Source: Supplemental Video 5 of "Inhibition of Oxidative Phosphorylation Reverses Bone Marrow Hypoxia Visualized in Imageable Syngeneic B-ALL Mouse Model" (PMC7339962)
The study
The authors infuse fluorescent mouse B-cell acute lymphoblastic leukemia (B-ALL) cells, driven by p190 BCR-ABL, into immunocompetent mice and use intravital microscopy to study the leukemia, blood vessels and oxygen in the bone marrow.

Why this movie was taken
It is part of a time course of where B-ALL cells are and how they behave relative to vessels and bone-forming cells. It is an intravital two-photon time-lapse inside the calvaria (skull) bone marrow of a living, anaesthetised OB-GFP (2.3ColGFP/C57BL6) mouse, on day 9 after intravenous infusion of the cells. Single panel. Red: B-ALL cells (tdTomato). Green: GFP in osteoblasts and osteocytes. Blue: blood, labelled with injected BSA-AF647. The frame interval, total duration and scale are not given for this movie.

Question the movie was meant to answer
On day 9, where are the leukemia cells relative to blood and to GFP-positive bone cells, and do they move, and if so where and how?

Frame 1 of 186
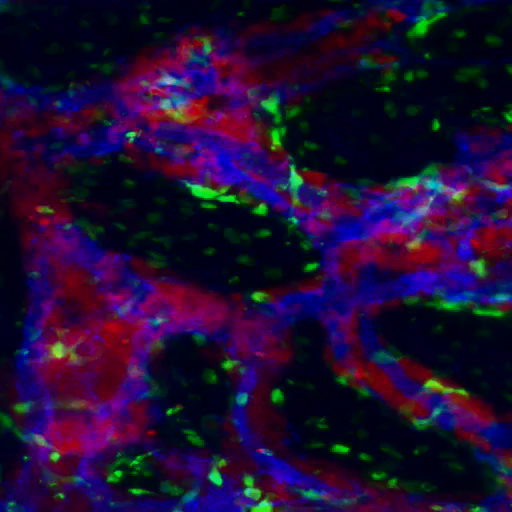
The calvarial marrow is a network of soft channels running through bone, where thin-walled sinusoids exchange cells and plasma with the surrounding blood-forming tissue. Osteocytes sit buried in the matrix, seen here as scattered small GFP-positive bodies in otherwise signal-free bone. Flattened GFP-positive cells lining several bone margins are probably osteoblasts on the endosteum.

By day 9 the tdTomato-positive B-ALL cells have expanded to occupy much of the marrow space. They form nearly continuous masses, with few individual cells resolvable, that fill the wide cavity and run as sleeves between vessel and bone in the narrow channels. The leukemia therefore lies close to both blood and bone surface, showing no obvious preference for either. The BSA tracer still marks continuous vessels, so plasma reaches them, although one frame cannot show flow. Where tracer and tdTomato overlap, vessels may lie above or below leukemia, or albumin may have leaked into the tissue. Some GFP-positive cells persist, including a branched one surrounded by leukemia in the large cavity; their number cannot be judged without a healthy control.

The time-lapse asks whether these crowded cells stay put, crawl through the marrow or travel in blood.

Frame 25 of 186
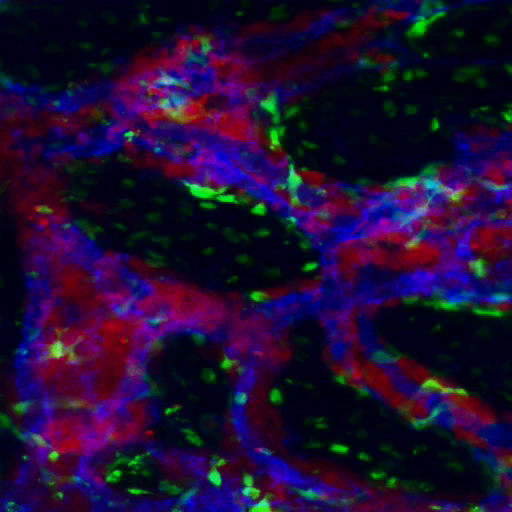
The packed leukemia stays in place over this interval. The tdTomato-positive masses, and the sleeves between vessel and bone, keep the same outlines against the fixed osteocytes. No B-ALL cell visibly crawls along bone or between neighbours. Crowding and adhesion to stroma may both hold the cells, but dense labelling could hide cells exchanging places, so this rules out bulk movement rather than all motility.

Blood seems to carry the exceptions. A bright, elongated tdTomato-positive body appears for one scan (about frames 16–21) inside a tracer-filled sinusoid that runs past the branched GFP-positive cells, stretched along the vessel axis. In the present scan it is gone, and a thinner streak lies farther along the same vessel, toward the junction. This fits leukemia cells swept through a lumen and smeared by motion during the scan. Whether it is one cell or two is unknown, so direction and speed stay open.

At the edge of that vessel, a small round tdTomato-positive body has now held its place for about two scans, as a cell pausing at the wall or beside it would. The GFP-positive cells show no clear change; the tracer is perhaps slightly grainier, too little to interpret yet.

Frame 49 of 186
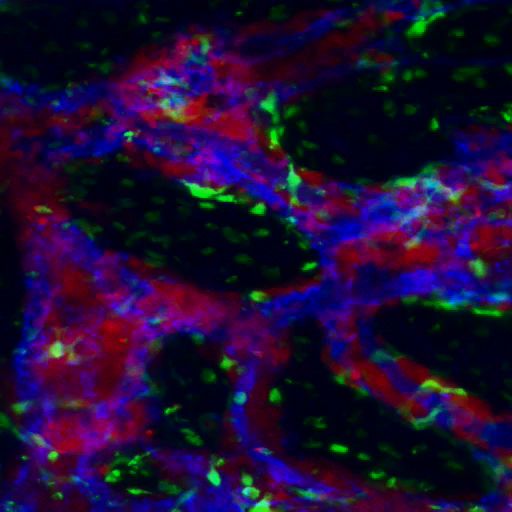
The leukemia still holds its ground. The tdTomato-positive masses and the paired sleeves flanking the vessel in the narrow channel keep their outlines and their contact with the same GFP-positive bone cells. This second stretch without net displacement strengthens the case that most B-ALL cells are retained in the marrow tissue.

Two single cells behave differently from the brief passages seen earlier. The round tdTomato-positive body at the edge of the sinusoid by the branched GFP-positive cells keeps its place scan after scan until about frame 45, then is missing from the latest scan. A stay of several scans followed by loss fits a cell that paused at the vessel margin and then left, although a small focus change could also remove it. Deeper in the same cavity, an elongated body appears about frame 40, in marrow with less tracer than the neighbouring sinusoid. It is still there now, equally bright and barely shifted, so it is not a cell swept by in blood. Whether it arrived from a vessel or from another depth is open.

The tracer is becoming more punctate along the sinusoids, while the vessel between the sleeves stays smooth. The osteoblasts and osteocytes do not visibly change.

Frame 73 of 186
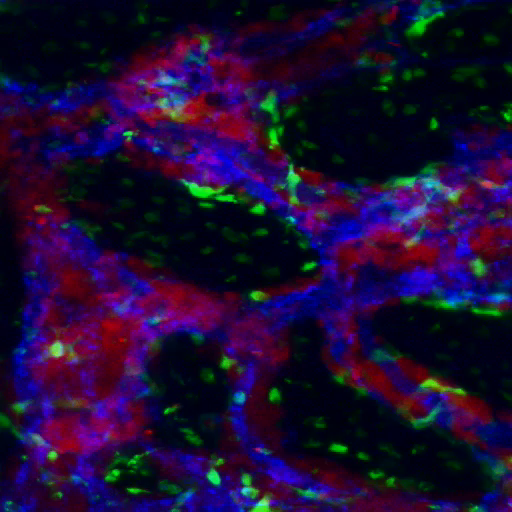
Most leukemia still stays put, but one tdTomato-positive cell probably crawls. The body deep in the vessel-rich cavity vacates its site and appears about one body length nearer the bone margin, then one and a half body lengths farther on, over a GFP-positive streak, where it is still bright now. Each site goes dark in the scan in which the next lights up, and brightness is similar throughout, so one cell moving in steps fits better than several coming into focus. It begins elongated roughly along its path and crosses marrow with far less tracer than the neighbouring sinusoid, which favours travel through tissue or along a vessel's outer wall, although a luminal crawl is not excluded.

Blood-borne traffic looks different. Two faint bodies share one scan (about frames 52–57) in the sinusoid beside the branched GFP-positive cells, and a brighter one sits there in a single later scan (about 64–69). Each is gone by the next scan, and they fall on the same straight line as the earlier streaks, which fits repeated passage along one lumen.

The masses, sleeves and bone cells do not visibly change. The tracer continues to gather into small bright dots along the sinusoids.

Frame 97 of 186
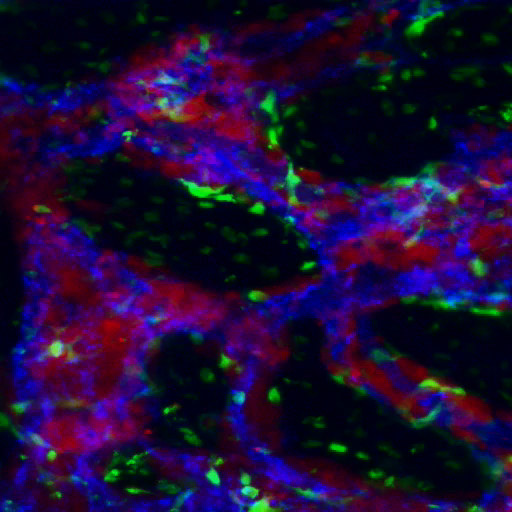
The leukemia stays lodged in the marrow, with no net displacement over this stretch. The tdTomato-positive masses, and the sleeves flanking the vessel in the narrow channel, keep their positions relative to osteocytes fixed in bone; the small shifts carry bone cells and leukemia together, so they are tissue drift rather than migration.

The cell that stepped across the vessel-rich cavity now stands still, on the GFP-positive streak near the bone margin, in every scan and with almost constant brightness. Stepwise movement followed by a long pause is a common pattern for crawling blood cells, and the pause may mean adhesion to an osteolineage cell or to a vessel wall beside it. The overlap in a single plane cannot show contact.

Along the sinusoid by the branched GFP-positive cells, no clear new passage stands out. A thin tdTomato-positive streak does lie along the vessel in the upper narrow channel at the start (to about frame 75), so circulation of leukemia has not stopped.

The BSA tracer keeps redistributing: dots multiply along the sinusoids, while the vessel between the sleeves stays smooth and grows dimmer. This probably reflects uptake from plasma by sinusoid-lining cells or nearby macrophages. GFP-positive bone cells do not visibly change.

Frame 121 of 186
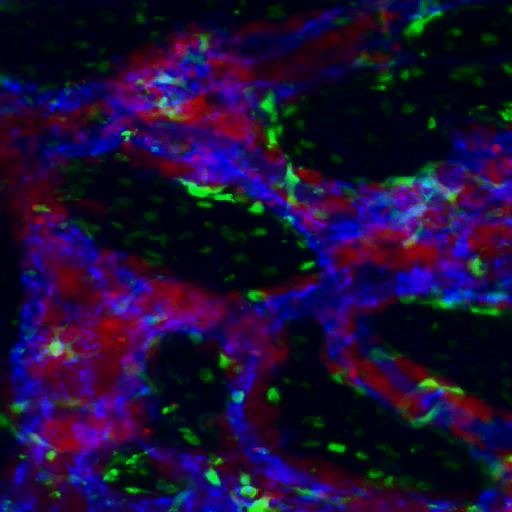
Leukemia cells are again visible in the blood space, while the bulk stays anchored. A small dim tdTomato-positive body sits in the tracer-filled sinusoid by the branched GFP-positive cells for about three consecutive scans, then is gone by about frame 112. With little other tdTomato signal around it, it is probably a B-ALL cell that slowed or stuck in the lumen for a while. Thin one-scan streaks follow at two places on the line of that same vessel, as expected for cells moving with flow.

The crawling cell's long pause has ended. It rounded and shifted slightly in the previous scan, and its site over the GFP-positive streak is now empty. In the same scan a compact round body of similar brightness appears about three body lengths farther along the same general heading, past the bone margin. This may be the same cell, released and moving faster, but a new arrival would look alike.

The packed masses and perivascular sleeves keep their positions, and the tracer grows more punctate along the sinusoids. One GFP-positive cell in the cavity looks notched now, but a single scan cannot establish a real shape change.

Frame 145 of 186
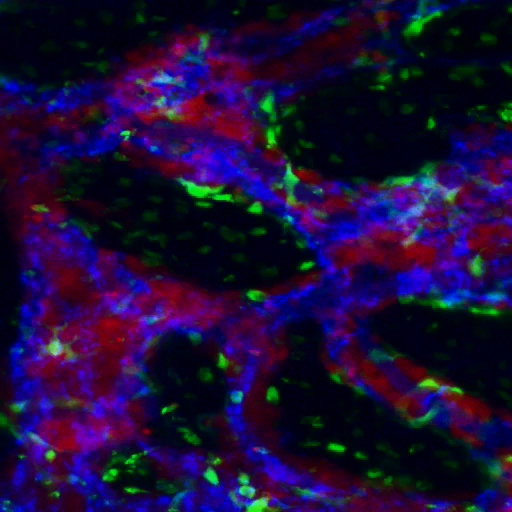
The packed population stays put, but leukemia cells move singly in two ways. In the sinusoid by the branched GFP-positive cells, an elongated tdTomato-positive body is stretched along the vessel axis in one scan (about frames 124–129), and a fainter one shows close by around frame 142. Both lie near the line of earlier sightings, so traffic seems to use one lumen repeatedly.

In the cavity on the other side of the bone island, where single cells can be resolved in tracer-rich marrow, a round tdTomato-positive body creeps. Over about five scans it advances by small steps, some one and a half body lengths in all, toward a GFP-positive cell and stays visible throughout. Its neighbours do not share the motion, so this is not tissue drift. Slow, continuous displacement fits crawling, within a sinusoid or beside it.

The compact body near the far bone margin is gone by the next scan, so its stay was brief. Short tdTomato-positive streaks over vessels in the narrow channels have been at the same sites since the start, so they are fixed cells or fragments rather than traffic.

The masses and sleeves hold their outlines. The notched GFP-positive cell looks full again, so the notch was probably a momentary scan effect.

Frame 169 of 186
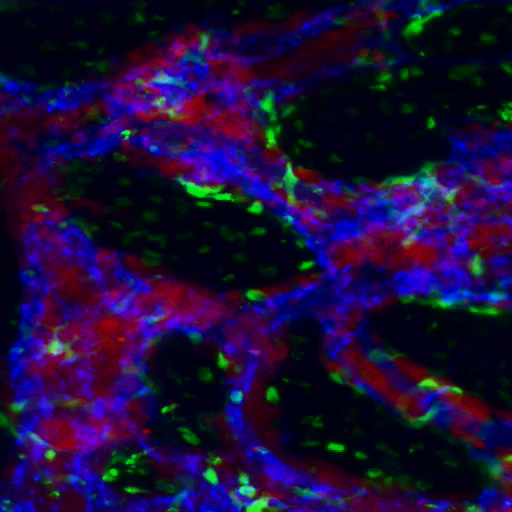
Most of the leukemia remains lodged in the marrow, while occasional cells probably still pass through in blood. A tdTomato-positive body lies in the sinusoid beside the branched GFP-positive cells in one scan (about frames 148–153), at the spot where earlier bodies appeared. Another then sits in the tracer-filled channel on the far side of the vessel junction in one scan (about 160–165), elongated along that vessel, and is gone by now. Neither leaves a connecting path, which fits fast flow better than crawling, though they need not be the same cell.

The round body that had been creeping in the opposite cavity is no longer at its last position, so it has moved on or left the focal plane.

Two much smaller bright tdTomato-positive spots, in the cavity with the star-shaped GFP-positive cell and at its bone edge, stay fixed throughout. They could be arrested cells, or fragments taken up by phagocytes.

The masses, perivascular sleeves and bone cells do not visibly change, which again points to retention with sparse traffic. The tracer is now strongly dotted along most sinusoids, while the vessel between the sleeves remains smooth, so the two kinds of vessel handle albumin differently.

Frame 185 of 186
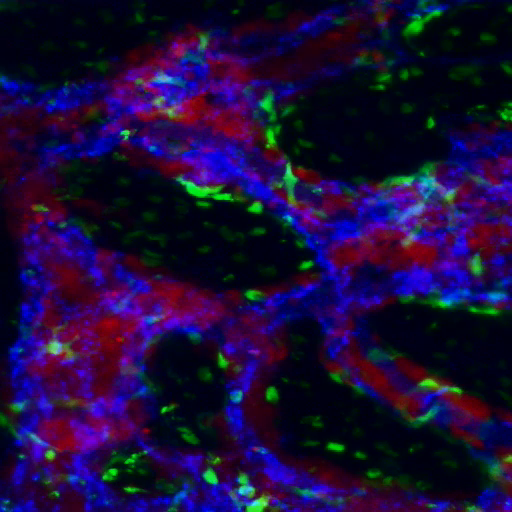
More leukemia cells probably pass through the blood while the rest of the population stays lodged. In one scan (about frames 172–177), one tdTomato-positive body lies among the branched GFP-positive cells and another sits closer to the vessel junction. Both fall on the same straight sinusoid used by earlier transients, and both are gone by the next scan, which fits flow better than crawling. In the present scan a thin streak lies along the vessel in the upper narrow channel, so a second vessel also appears to carry leukemia.

The two tiny bright spots in and beside the star-shaped cell's cavity remain fixed.

The tdTomato-positive masses, perivascular sleeves and bone cells end the movie essentially unchanged. The tracer does not: albumin that began as smooth vessel filling is now largely in dots along the sinusoids, while the vessel between the sleeves is still smooth but dimmer. That pattern fits removal from plasma and uptake by the sinusoid wall or adjoining macrophages.

On day 9, then, most B-ALL cells appear retained next to both vessels and bone. The visible movement is repeated brief passage in vessels plus slow relocation of a few single cells. Exchange of places inside the densest masses remains hard to see.

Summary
Sinusoids thread the calvarial marrow between bone faces lined by probable osteoblasts, bringing plasma close to the tissue where B-ALL cells lodge and expand. By day 9 (frame 1) tdTomato-positive leukemia already fills much of the marrow, as dense masses in the wide cavities and sleeves flanking a vessel in narrow channels. From frame 1 to 185 these populations hold their positions relative to osteocytes, so most cells appear retained, probably by crowding and stromal adhesion.

Against this fixed background, single cells move in two ways. Bodies present for one scan recur along one straight sinusoid past the branched GFP-positive cells (around frames 16–27, 52–57, 64–69, 112–129, 148–153 and 172–177), often stretched along it, which fits passage in blood. Others relocate slowly: one steps across the vessel-rich cavity (frames 40–63), pauses to about frame 117 and departs, and another creeps in the opposite cavity (about 117–147). GFP-positive bone cells show no lasting change. The albumin tracer shifts steadily from smooth vessel filling to dots along sinusoids. The file holds about 32 distinct scans, each shown for roughly six frames; the scan interval is unknown, so times are frame numbers only.

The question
The movie answers most of it. Location is clear at tissue scale: leukemia lies beside both tracer-filled vessels and GFP-positive bone cells, with no obvious preference (frames 1, 49, 97, 145 and 185). Retention of the bulk is also clear. Even the cell-scale tdTomato pattern of the sleeves still matches at the end (correlation about 0.9). It matches poorly in the middle of the star-shaped cell's cavity (about 0.4), where local rearrangement or low contrast could be responsible.

Movement in blood is well supported: about ten brief sightings fall within a few micrometre-scale pixels of one vessel axis, while parallel lines through neighbouring marrow give almost none. They show neither speed nor direction. Slow relocation of a few cells is also supported, because each site empties as the next fills and brightness is kept. Whether these cells crawl in tissue or along a vessel wall is not resolved. Leukemia cells of other lineages, AML and T-ALL, were motile in calvarial marrow when sparse (PMC6446728), so the stillness here may reflect crowding, lineage or both.

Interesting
1. Tracer dots rise from about 410 (frame 9) to 640 (frame 183). Signal in the smooth vessel between the sleeves falls by about a quarter, while a sinusoid at the cavity edge brightens by about 30%. Loss from plasma with uptake by sinusoidal endothelium or macrophages fits best; GFP detail stays constant, which argues against focus. The day 3 movie, with sparse leukemia, also becomes punctate after tracer arrives, so dense leukemia is not required. Marrow sinusoids express the scavenger receptor stabilin-2 (PMC8630019), and liver sinusoids clear oxidized albumin through stabilins (PMC10625979), but uptake here is inferred. The smooth vessel is probably not a sinusoid. Confidence is high in the redistribution, moderate in the cause. Test with inert dextran, endothelial and macrophage markers, and leukemia-free controls.

2. The cell that stepped across the cavity paused over a GFP-positive streak for about ten scans, and as it vanished a round body appeared about three body lengths farther on. It may have adhered to an osteolineage cell and then been released. Confidence is moderate for the stepping, low for contact and for the final jump. Test with fast z-stacks and a vessel-wall marker.

3. Two tiny bright tdTomato-positive spots, in and beside the star-shaped cell's cavity, are visible from frame 1 and stay fixed. They could be arrested cells, or debris inside phagocytes. I am confident they persist, not what they are. Test with a macrophage reporter, a death marker and z-stacks.

4. A branched, star-shaped GFP-positive cell persists inside the dense leukemia, away from the obvious bone margins. It may be an osteolineage stromal cell that survives leukemic crowding, or a cell on bone just outside the focal plane. Confidence is low. Test with bone second-harmonic imaging, stromal markers and repeated imaging over days.

